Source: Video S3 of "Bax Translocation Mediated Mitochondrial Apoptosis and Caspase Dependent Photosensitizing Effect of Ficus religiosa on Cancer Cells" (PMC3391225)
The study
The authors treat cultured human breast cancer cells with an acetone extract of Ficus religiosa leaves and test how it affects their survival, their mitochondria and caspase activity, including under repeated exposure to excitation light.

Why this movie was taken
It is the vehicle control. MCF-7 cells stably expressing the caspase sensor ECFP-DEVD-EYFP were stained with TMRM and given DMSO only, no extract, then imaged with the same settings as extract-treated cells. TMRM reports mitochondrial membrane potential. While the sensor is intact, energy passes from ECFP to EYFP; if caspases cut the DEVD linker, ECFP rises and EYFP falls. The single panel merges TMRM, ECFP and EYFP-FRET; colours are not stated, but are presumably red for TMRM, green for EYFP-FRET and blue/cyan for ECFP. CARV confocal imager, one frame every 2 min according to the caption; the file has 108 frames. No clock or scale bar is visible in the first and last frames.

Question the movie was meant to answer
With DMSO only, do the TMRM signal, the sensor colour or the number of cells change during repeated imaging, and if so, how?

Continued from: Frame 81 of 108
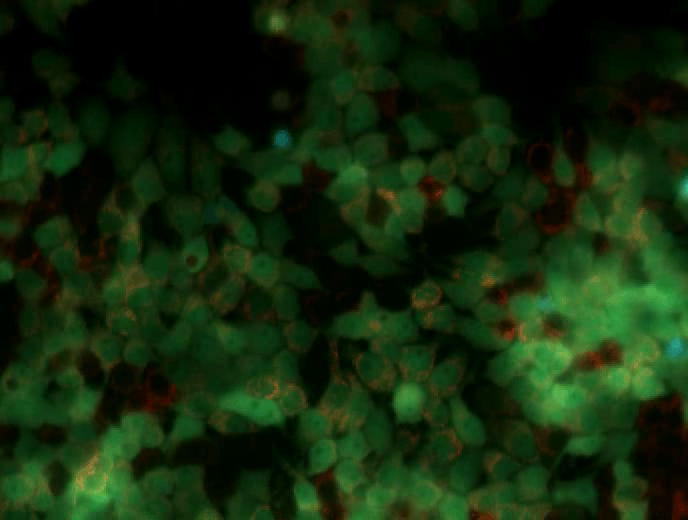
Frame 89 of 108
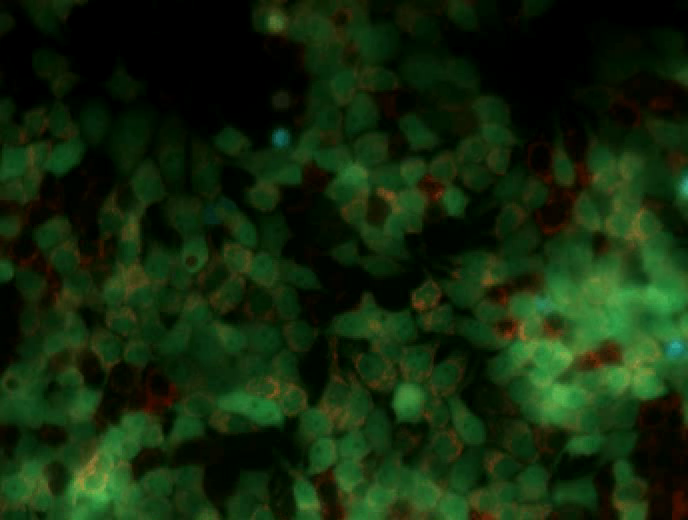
The culture stays energised and largely caspase-inactive at about 176 minutes of repeated exposure in DMSO. The compact cell beside the central gap changes most clearly: its rounded outline becomes more angular and elongated, with a pointed edge toward the gap, while its granular TMRM ring and EYFP-FRET persist. A dying cell would be expected to round up and bleb, so this reversal of its earlier rounding probably reflects renewed spreading or protrusion, and further weakens the early-stress reading from about 70 minutes.

In the piled-up patch, sensor-bright cells shift slightly against one another, but the sensor-poor pair keeps its TMRM and the ECFP-dominant bodies gain no company. The faint patches in the left-hand island show no lasting change. The rounded cell in the lower central island still neither divides nor shifts toward ECFP, and no cell visibly detaches.

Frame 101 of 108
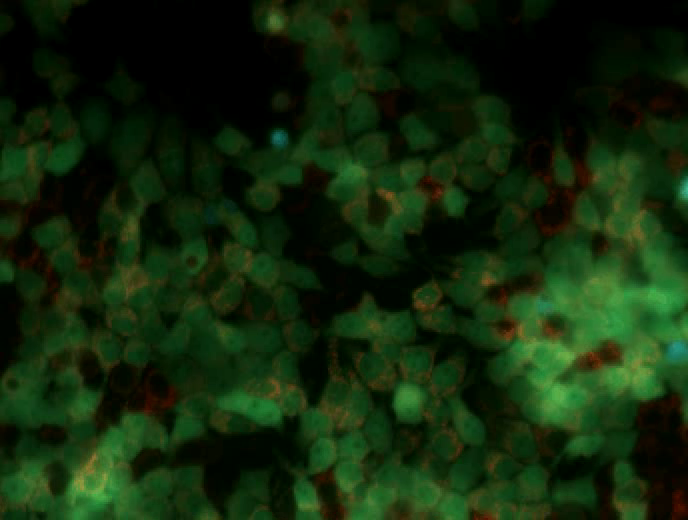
The living culture stays energised and largely caspase-inactive at about 200 minutes of repeated exposure in DMSO. The body that was already ECFP-dominant at the far edge of the piled-up patch looks broader and more diffuse from roughly 188 minutes, and its centre dims slightly. It has swung between compact and broad several times before, almost as widely at about 34, 140 and 158 minutes, so a dead cell rocking or drifting through focus fits better than a lasting swelling. Because it was ECFP-dominant beforehand, the change is not evidence of new cleavage, and its neighbours keep their EYFP-FRET balance.

The sensor-poor pair in the patch still holds granular TMRM, so mitochondria beside this body remain charged. The compact cell beside the central gap keeps its bright ring while its outline changes slightly and its pointed process draws back, again fitting motility. No cell visibly detaches, and the rounded cell in the lower central island still neither divides nor shifts toward ECFP.

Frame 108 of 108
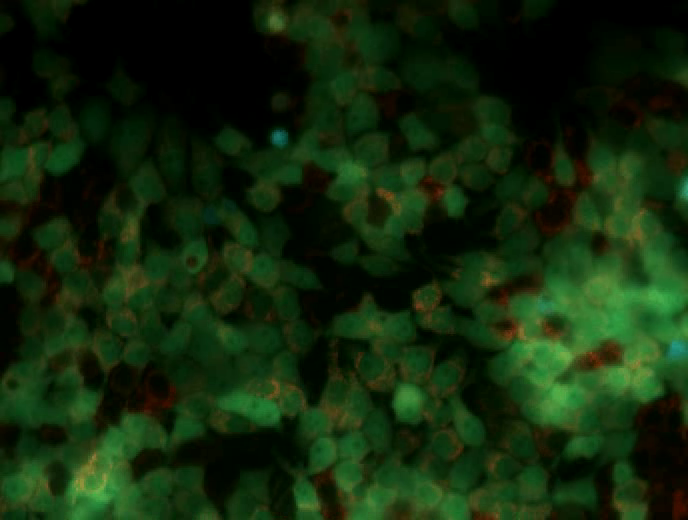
The culture ends much as it began: after about 214 minutes of repeated exposure in DMSO, mitochondria still hold their voltage and caspases stay largely off. No cell visibly detaches over these last 14 minutes. TMRM remains granular in the compact cell beside the central gap and in the sensor-poor pair within the piled-up patch. The ECFP-dominant body at that patch's far edge tightens again slightly, and the partly visible one at its outer margin dims in both sensor signals, as bodies moving in or out of view would.

Over the whole control, TMRM has declined slowly by about 12 to 15%, against about 3% for EYFP-FRET and 6% for ECFP. Bleaching or gradual dye loss would do this, but a small fall in voltage cannot be excluded. Solvent plus this light dose therefore causes no widespread depolarisation, sensor cleavage or cell loss within about three and a half hours. Antioxidant defences and respiration probably keep pace with whatever oxidative stress the light generates. Damage hidden in the out-of-focus pile and later death remain untested. The control alone also cannot say whether extract sensitises cells to light, only that light with DMSO is not enough to produce widespread death here.

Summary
Respiration charges the mitochondria, and the voltage holds TMRM in granules around each nucleus. While caspases are off, the intact DEVD linker keeps EYFP-FRET above ECFP. The MCF-7 culture stayed in this state from 0 to about 214 minutes in DMSO under repeated light. The few bright ECFP-dominant bodies were there at the start and are probably dead cells; they shifted or changed outline back and forth, and no neighbours visibly joined them. Two faint ECFP-leaning patches in the left-hand island were already present by 2 to 4 minutes and never rose in a sustained way; a pre-existing dim cell or fragment is likelier than cleavage, but this is unproven. TMRM dropped in one frame at about 142 minutes along a smooth gradient across the field, with the sensor unaffected, and was back by 144 minutes, as one unevenly lit exposure would produce. Living cells moved locally: the compact cell beside the central gap rounded, pushed out a process and became angular by about 176 minutes while keeping TMRM; its neighbour closed the notch below it at about 60 to 76 minutes; and a bright cell in the lower central island gradually lost its tapered foot. No cell clearly divided or detached.

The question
With DMSO only, TMRM, sensor balance and cell number do not change substantially. Frames 1, 28, 63, 76 and 108 show the same cells with granular TMRM and EYFP-FRET dominant. From first to last frame TMRM falls about 12% (about 15% in sensor-poor cells), ECFP about 6% and EYFP-FRET about 3%. Bleaching or dye loss would explain this, though a small voltage drop is possible; dips and steps shared by all three signals (frames 61 to 68 and 77) are excitation or detection changes. Frame 72 is the only marked TMRM loss, and it is technical. For comparison, in the authors' extract-treated movie taken every 2 minutes, TMRM-channel signal in the initially fluorescent area falls by nearly half within 36 minutes and three quarters within 90, ECFP rises early relative to EYFP-FRET, and most cells then round and are lost. The movie answers clearly for widespread effects within 3.5 hours, but only partly for small ones: the merge is uncalibrated and compressed, the pile is out of focus, and later death is unseen. Sensor silence alone is also weak evidence of survival, because MCF-7 lacks caspase-3 and showed no significant DEVD-cleaving activity when staurosporine induced death (PMC2376174).

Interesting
1. A sensor-bright cell in the left-hand island encloses a round, sensor-poor body with some TMRM-channel signal, from frame 1 to 108. It could be a cell-in-cell structure, since MCF-7 cells are competent for entosis (PMC6002405), or a vacuole with debris. Confidence is low to moderate. Z-stacks with membrane, E-cadherin and LAMP1 markers would distinguish these.

2. No division is clear among roughly two hundred cells in 3.5 hours. Cycling MCF-7 cells should probably give several divisions, so light, TMRM or crowding may slow the cycle without killing. The bright round cell in the lower central island is not good evidence of mitotic arrest: it was pear-shaped for the first hour, with a nucleolus-like spot, and rounded only gradually. Confidence is low, because divisions could be missed. Phospho-histone H3 and EdU, with and without light, would test this.

3. Sensor-poor cells occur in clusters, perhaps clones that silenced or lost the transgene; confidence is moderate. They are blind to caspase readout and may differ in drug response. Sorting them, genomic PCR for the transgene and an independent caspase-7 assay would test this.

